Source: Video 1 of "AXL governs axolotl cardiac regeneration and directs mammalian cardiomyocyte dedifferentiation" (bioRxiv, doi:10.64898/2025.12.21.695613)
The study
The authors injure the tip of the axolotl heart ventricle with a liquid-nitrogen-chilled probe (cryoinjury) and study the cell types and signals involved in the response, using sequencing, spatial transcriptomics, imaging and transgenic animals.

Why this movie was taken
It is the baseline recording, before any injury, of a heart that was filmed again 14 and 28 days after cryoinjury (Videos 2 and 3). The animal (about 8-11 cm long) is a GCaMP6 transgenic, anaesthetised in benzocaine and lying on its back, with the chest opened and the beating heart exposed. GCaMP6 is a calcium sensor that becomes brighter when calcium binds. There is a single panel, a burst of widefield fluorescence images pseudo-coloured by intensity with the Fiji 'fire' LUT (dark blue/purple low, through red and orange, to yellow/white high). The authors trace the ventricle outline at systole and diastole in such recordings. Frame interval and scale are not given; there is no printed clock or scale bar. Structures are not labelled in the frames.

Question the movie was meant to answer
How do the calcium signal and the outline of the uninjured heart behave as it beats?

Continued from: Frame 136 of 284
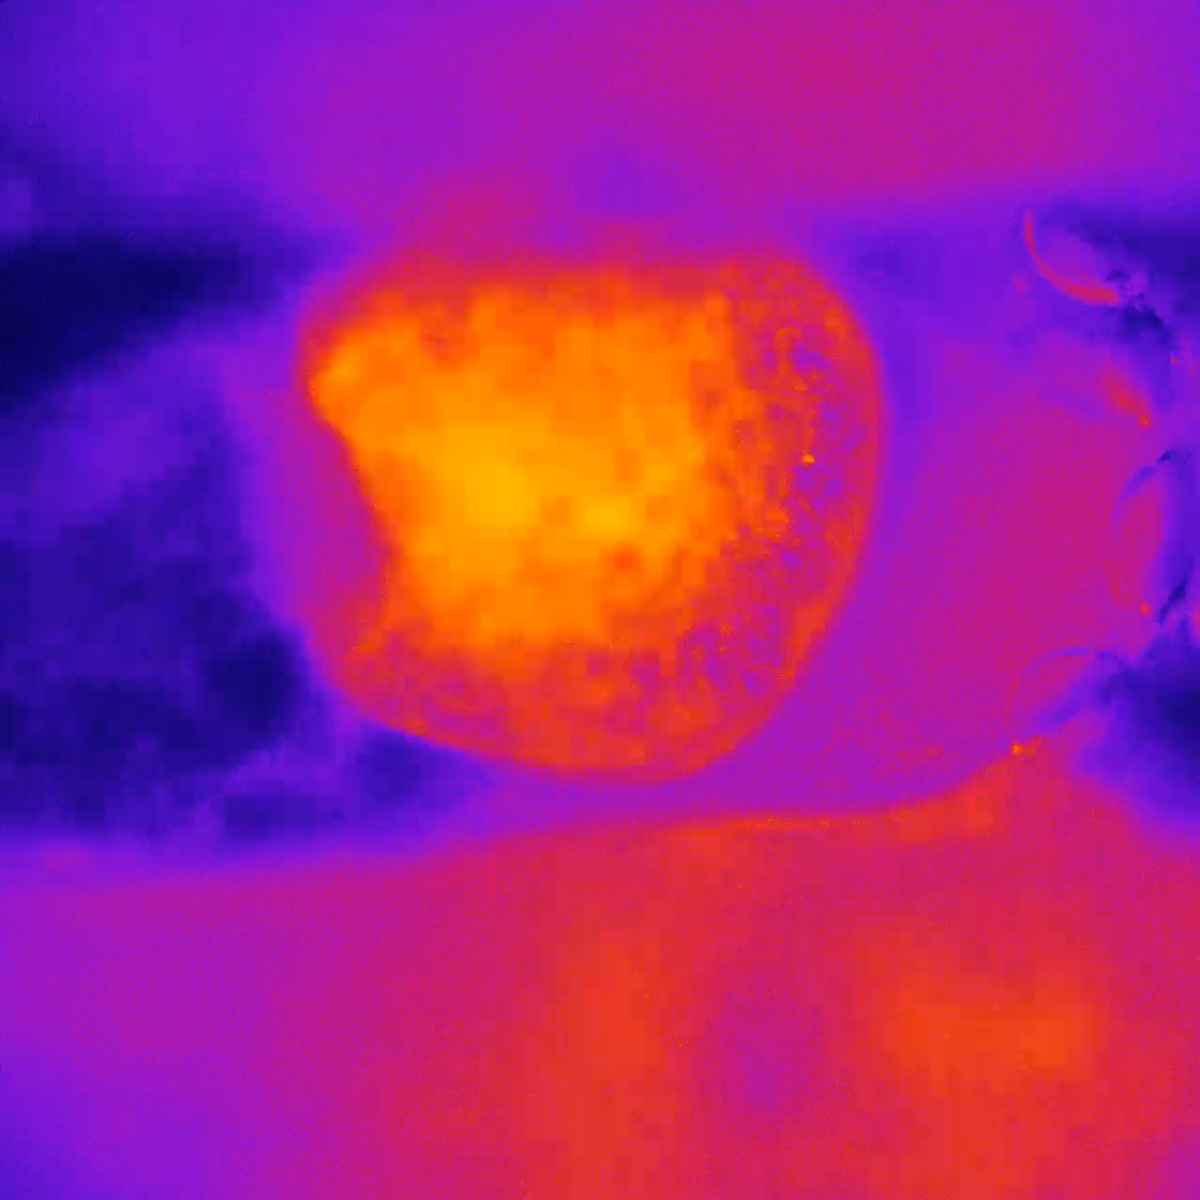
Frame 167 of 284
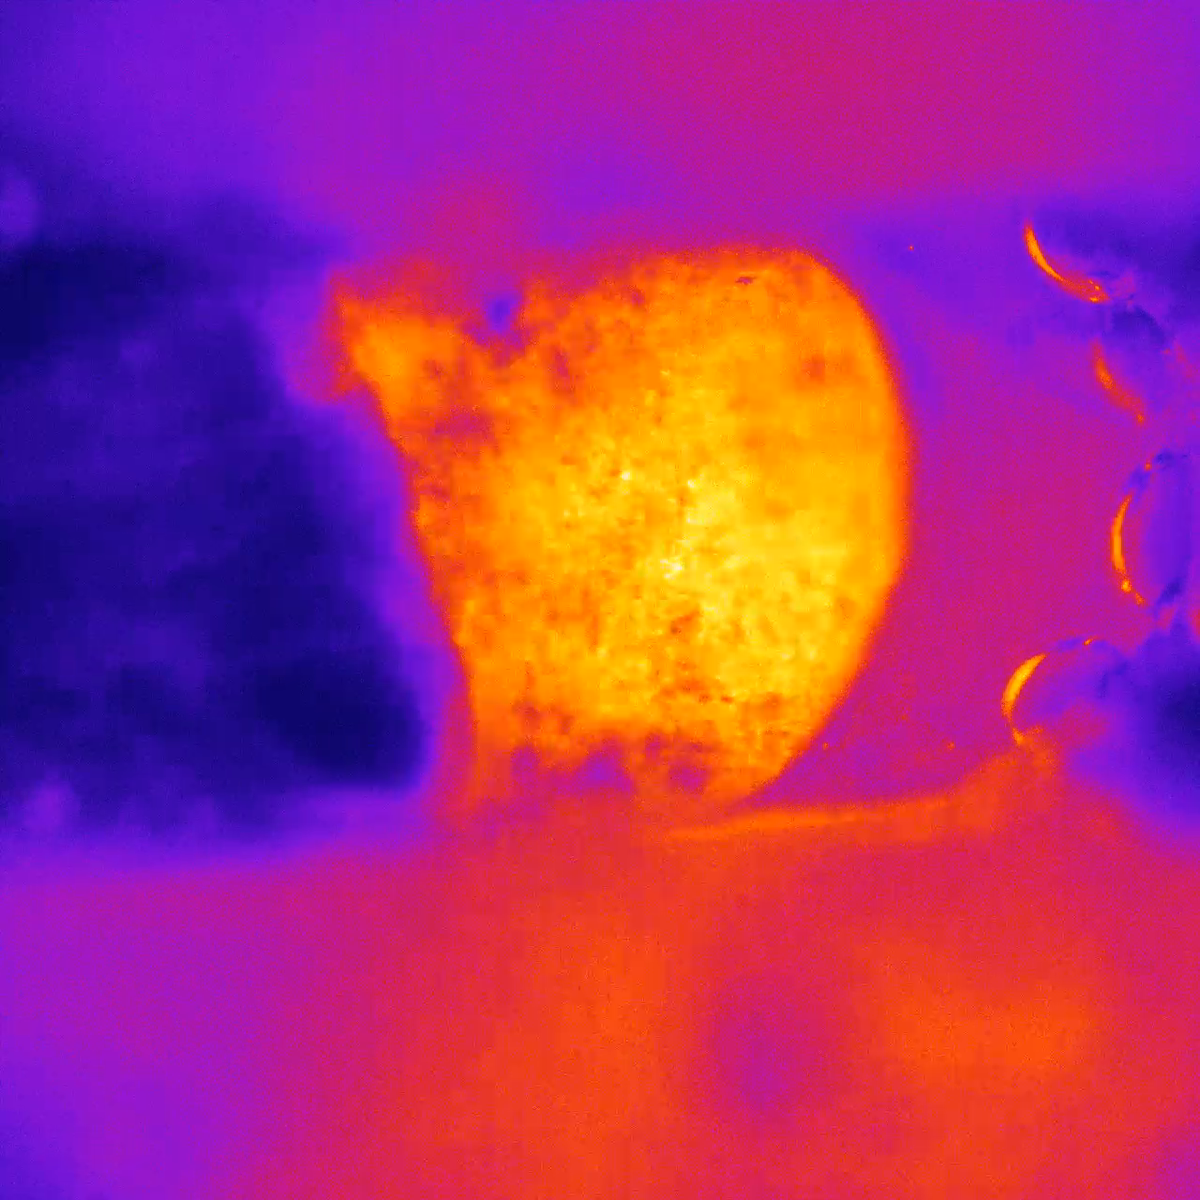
The ventricle goes through its third visible calcium upstroke and is now late in systole, about 54 frames after the same stage of the previous beat. GCaMP6 nears the top of its range within five frames, holds for about ten, then declines gradually, consistent with a long action-potential plateau sustaining systole.

Contraction accompanies the rise. The chamber shortens and narrows as calcium climbs, then shortens further toward the end of the bright phase while its flanks spread. As signal falls, the free border swings apexward first, briefly lengthening the outline, and the basal edge follows as the presumed atrium expands and darkens, probably refilling.

The apical dark grains lose most of their contrast during the upstroke, as the chamber shrinks. Contraction is probably squeezing blood from the trabecular spaces, although myocytes brightening around those spaces would also hide it. The faint flecks that survive do not simply vanish as signal falls: they stay in the wall and at first lag behind the free border, leaving a smooth apical surface beyond them. The apex is therefore probably rolling into view, which would help keep it bright, so the earlier base-to-apex dimming may overstate regional differences in calcium removal.

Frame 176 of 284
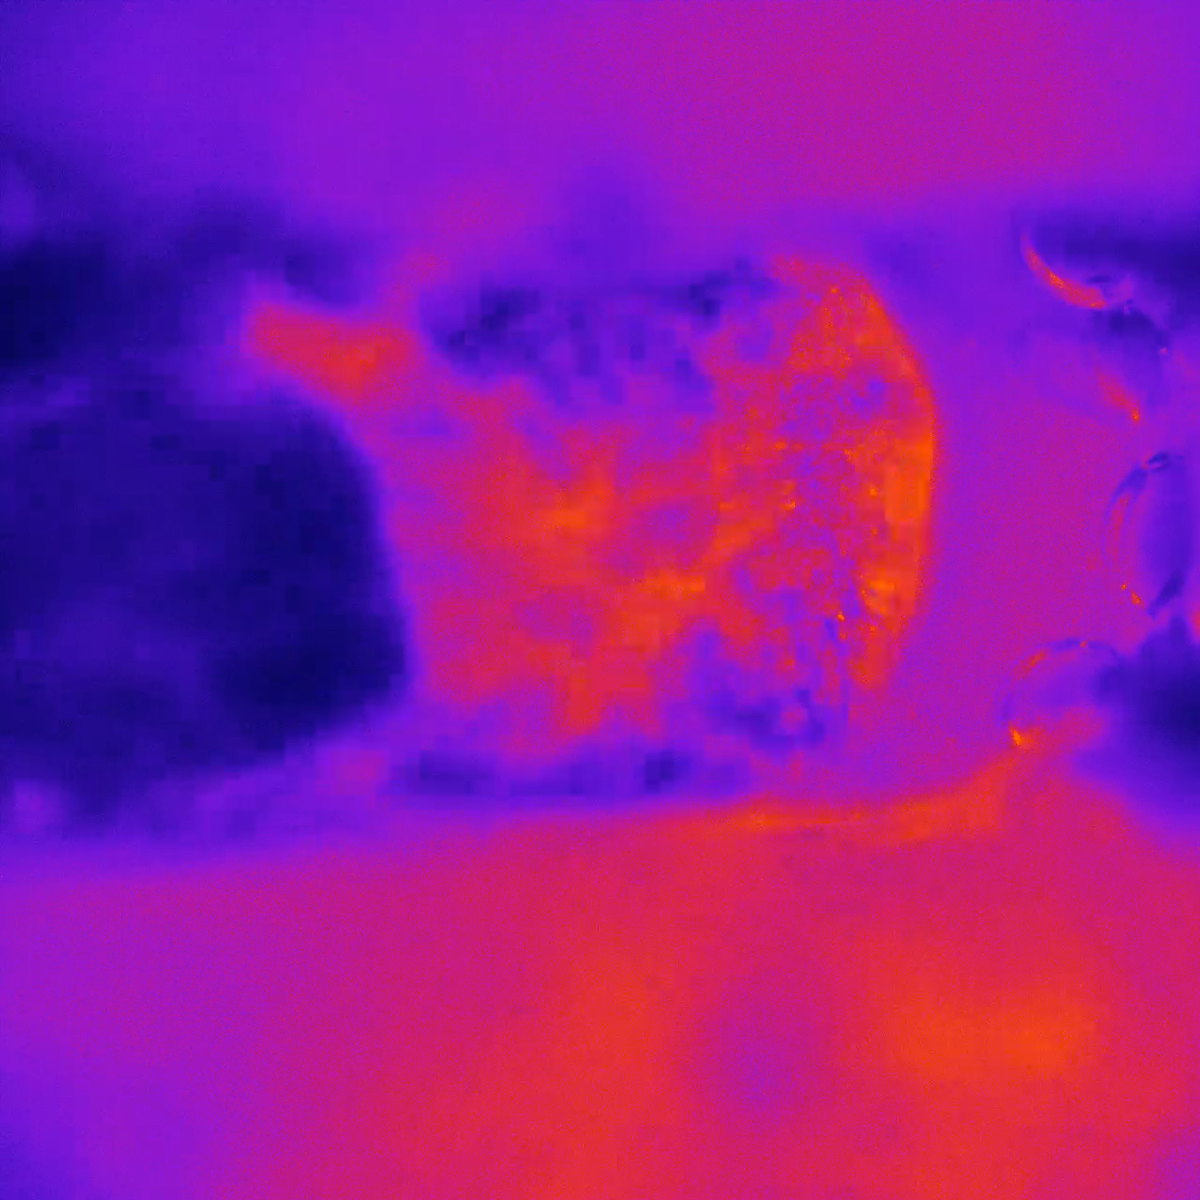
The ventricle ends its fourth visible systole and begins filling, roughly 53 frames after the same stage of the last beat, so pacing remains steady. GCaMP6 declines slowly for about six frames while the outline barely moves, then collapses within three as the basal edge retreats, the free border moves slightly outward and the outflow strip is drawn baseward. The myocytes therefore seem to lower calcium well before the chamber visibly lengthens.

The flank beside the outflow strip dims first, behind a surprisingly sharp, grainy edge with bright apical muscle beyond it. Gap-junction-coupled myocytes would probably give a softer gradient, so blood entering trabeculae that relax early may contribute, tempering my earlier preference for calcium removal alone. Dark grains then spread almost to the apex, sparing a thin bright rim, probably late-dimming outer muscle seen edge-on.

The presumed atrium becomes smaller and rounder but stays dark, consistent with early emptying; whether it is contracting remains unresolved.

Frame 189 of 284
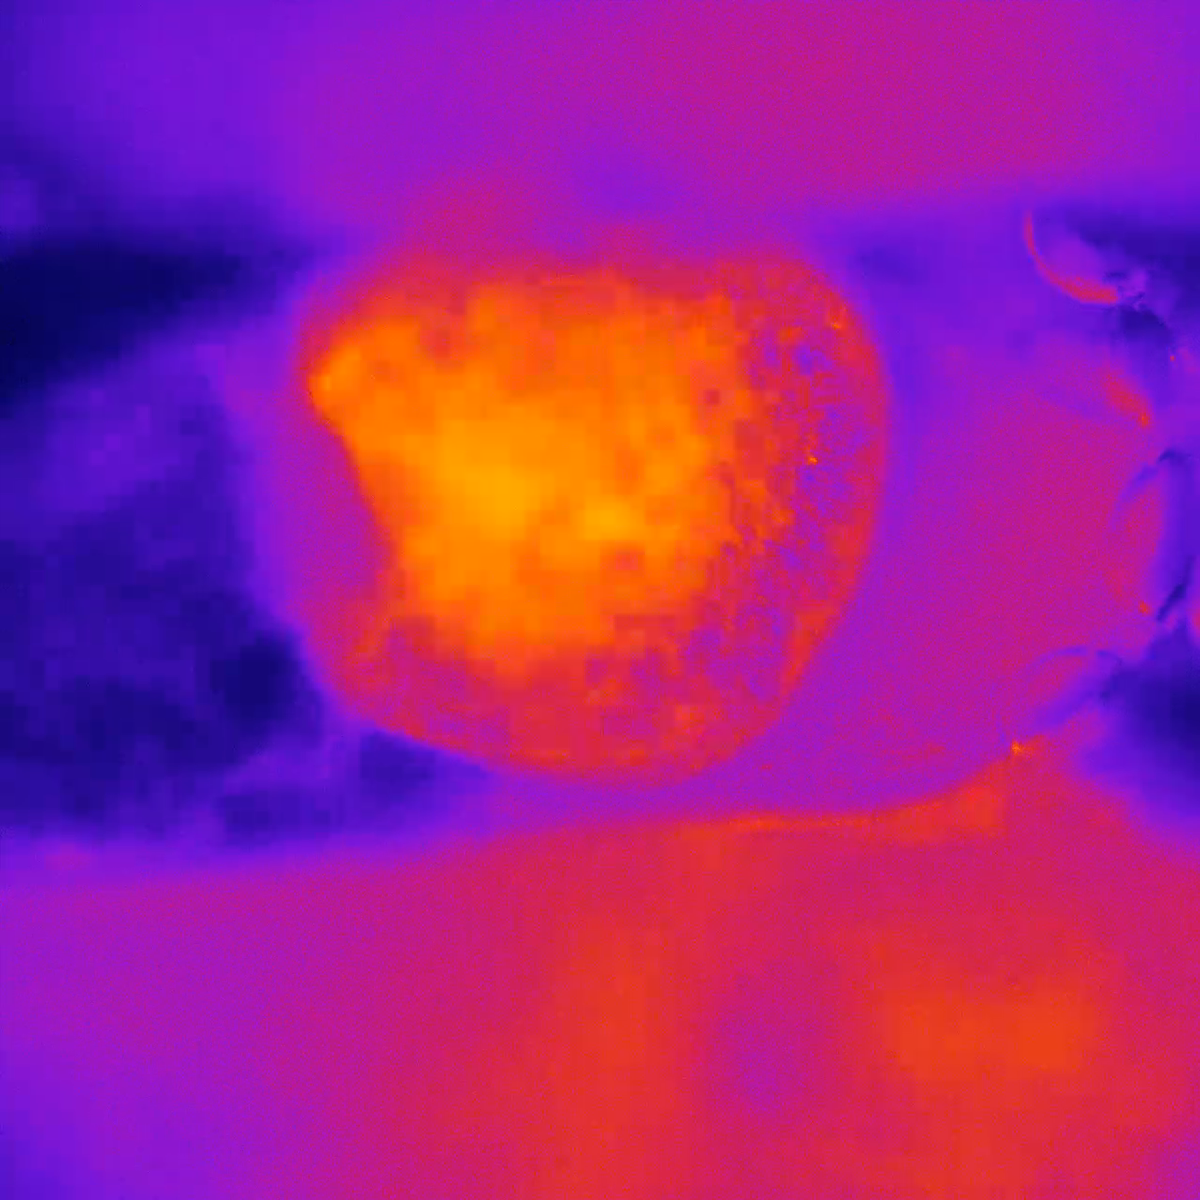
The ventricle fills to its most relaxed state and fires its fourth visible upstroke, again about 53 frames after the last. As the presumed atrium shrinks and lightens, dark blood patches spread across both flanks and the apex. GCaMP6 then bottoms out and surges within about six frames, from a basal-central band next to the outflow strip.

The two flanks now give a useful test. Both are similarly dark near the minimum, yet the flank beside the outflow strip brightens with the central muscle, while the opposite flank lags by one or two frames. That early flank also dimmed first. A first-on, first-off order fits a real activation sequence and partly restores the conduction reading I had weakened, although uneven blood clearance or wall thickness could still contribute.

The free border starts moving baseward just before the rise and continues through it, while the base stays nearly still and the chamber rounds up. The chamber thus loses about a tenth of its length while calcium is still climbing. A little of this may be passive recoil, but most is probably early contraction.

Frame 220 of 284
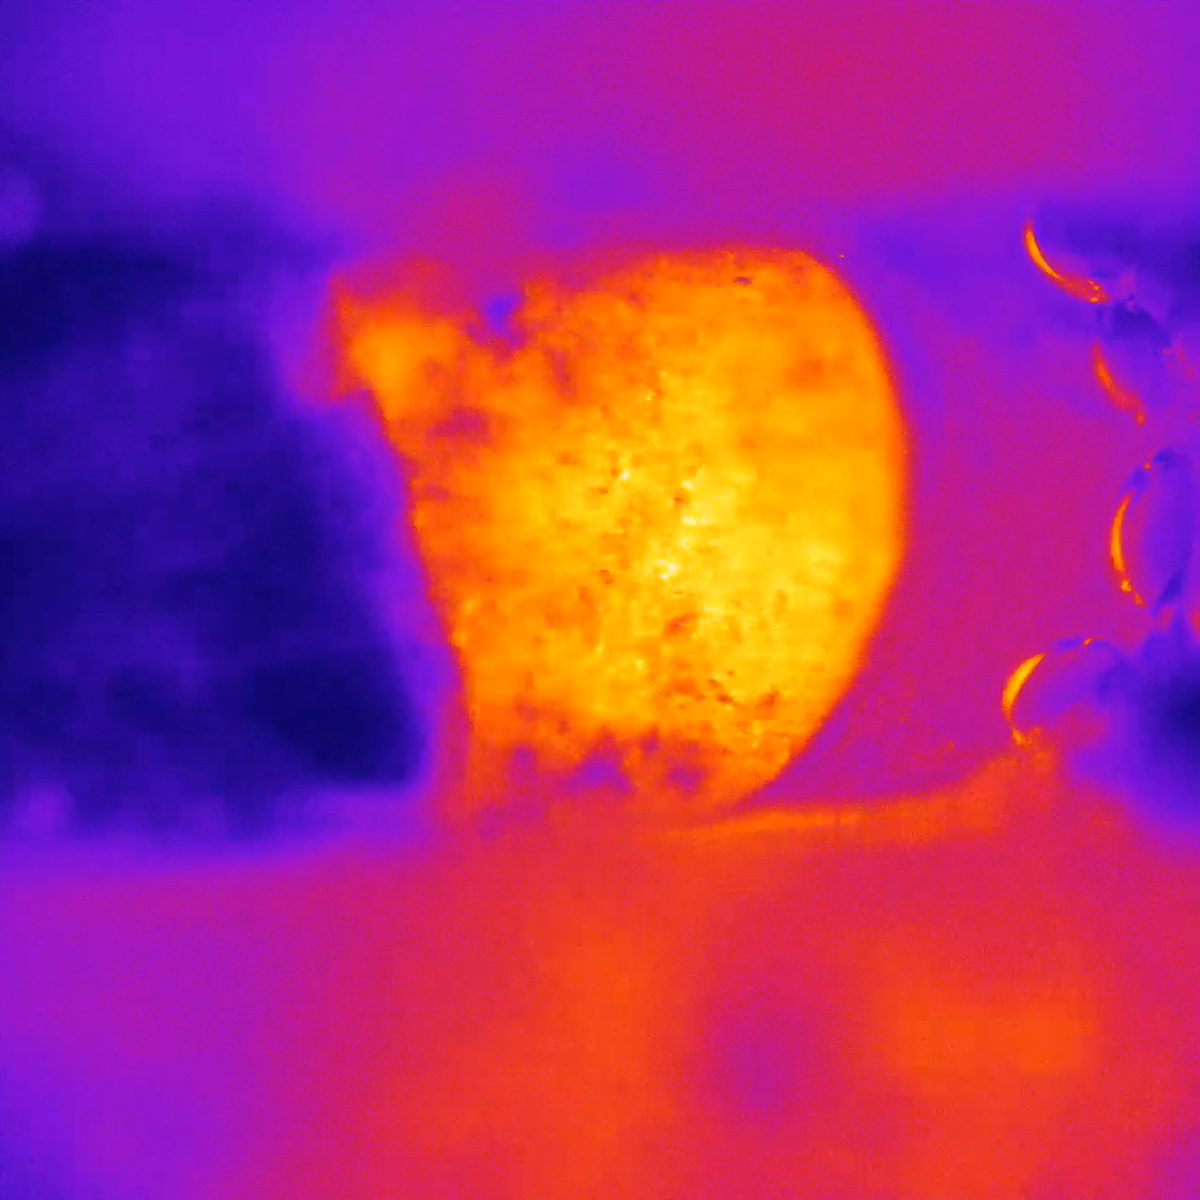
The ventricle completes its fourth visible upstroke and is now late in systole, about 53 frames after the same stage of the last beat. GCaMP6 nears the top of its range within five frames, holds for roughly ten, then declines gradually.

Shortening comes in two steps. The free border first moves baseward as calcium completes its rise. Near the end of the hold, the dim basal margin, broad until then, narrows sharply as the atrial edge bulges against it and the free border reaches its most baseward position. If this margin belongs to the ventricle, base-apex length has fallen by about a fifth in this interval; it may instead be atrioventricular-canal tissue. As signal falls, the free border swings apexward ahead of the base, so the outline lengthens again before the basal edge catches up and the presumed atrium enlarges and darkens, probably refilling. The whole heart is therefore shifting and probably tilting at this stage.

The late-lighting flank near the body wall dims as early as the flank beside the outflow strip. This contradicts my first-on, first-off argument; late-activated myocytes may have briefer transients, or blood and tilt may shade that flank.

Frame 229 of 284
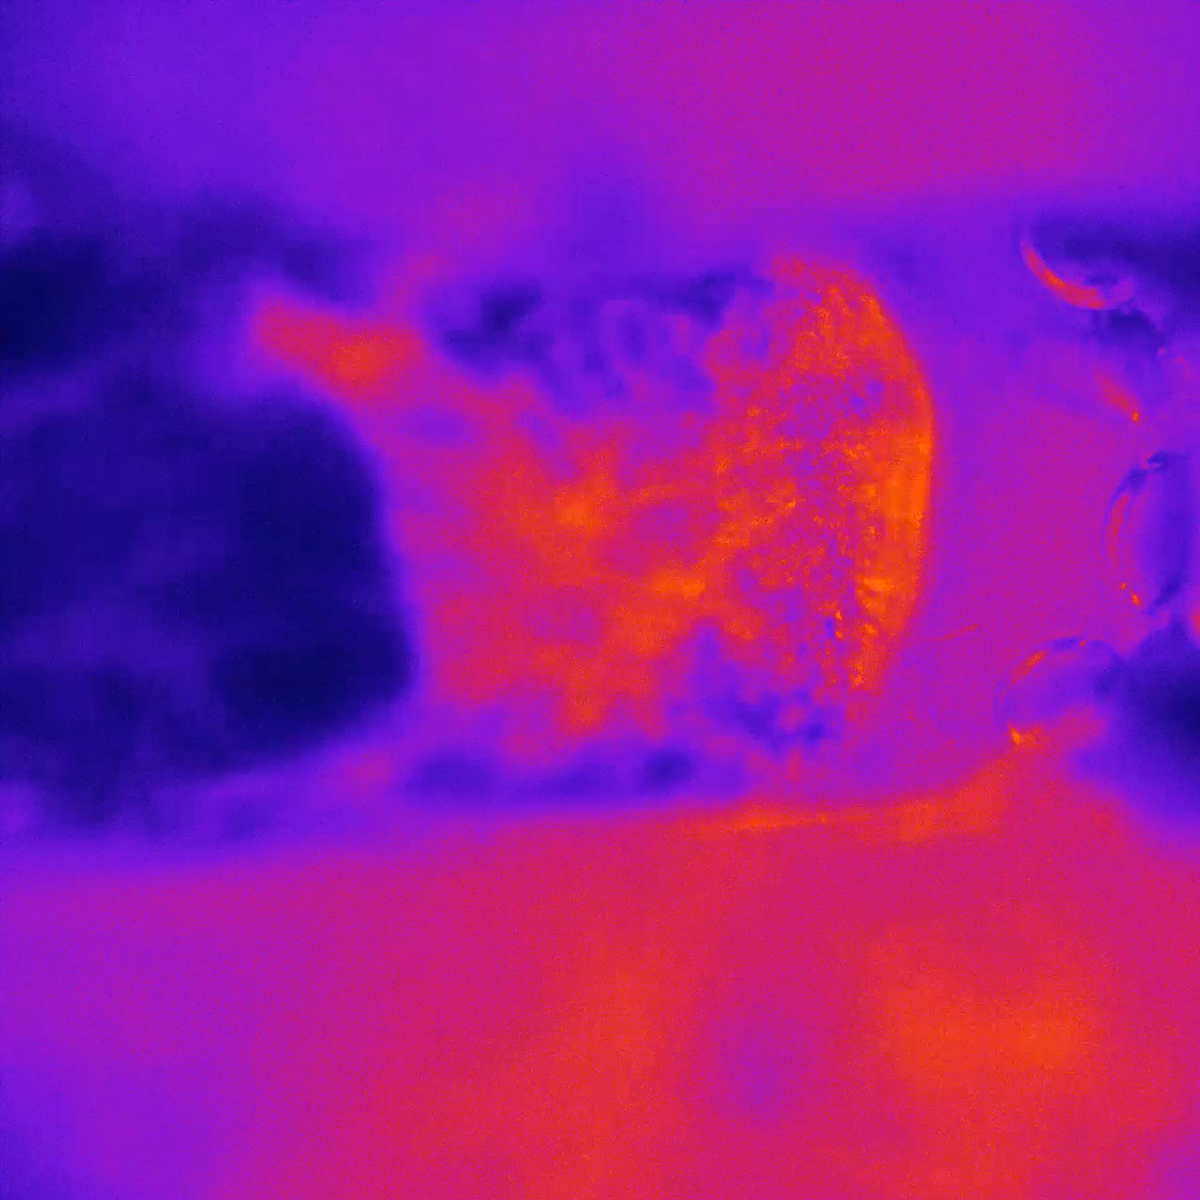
The ventricle ends its fifth visible systole and begins filling, about 53 frames after the same stage of the last beat, so pacing is still steady. GCaMP6 signal declines gently for about seven frames while the outline barely moves. It then collapses within two, as the basal edge retreats, the free border moves slightly outward and the outflow strip is drawn baseward, still brighter than the adjoining muscle.

The flank beside the outflow strip again dims first, as a grainy patch. The presumed atrium is still dark and pressing against the base at that stage, and rounds back only with the collapse. Fresh atrial blood is therefore an unlikely cause of the early patch. Local calcium removal fits better, although still-contracting apical muscle could push residual blood into trabeculae that relax early.

The later branching dark patches on both flanks coincide with lengthening and are more likely atrial inflow. The apical rim again holds its signal longest.

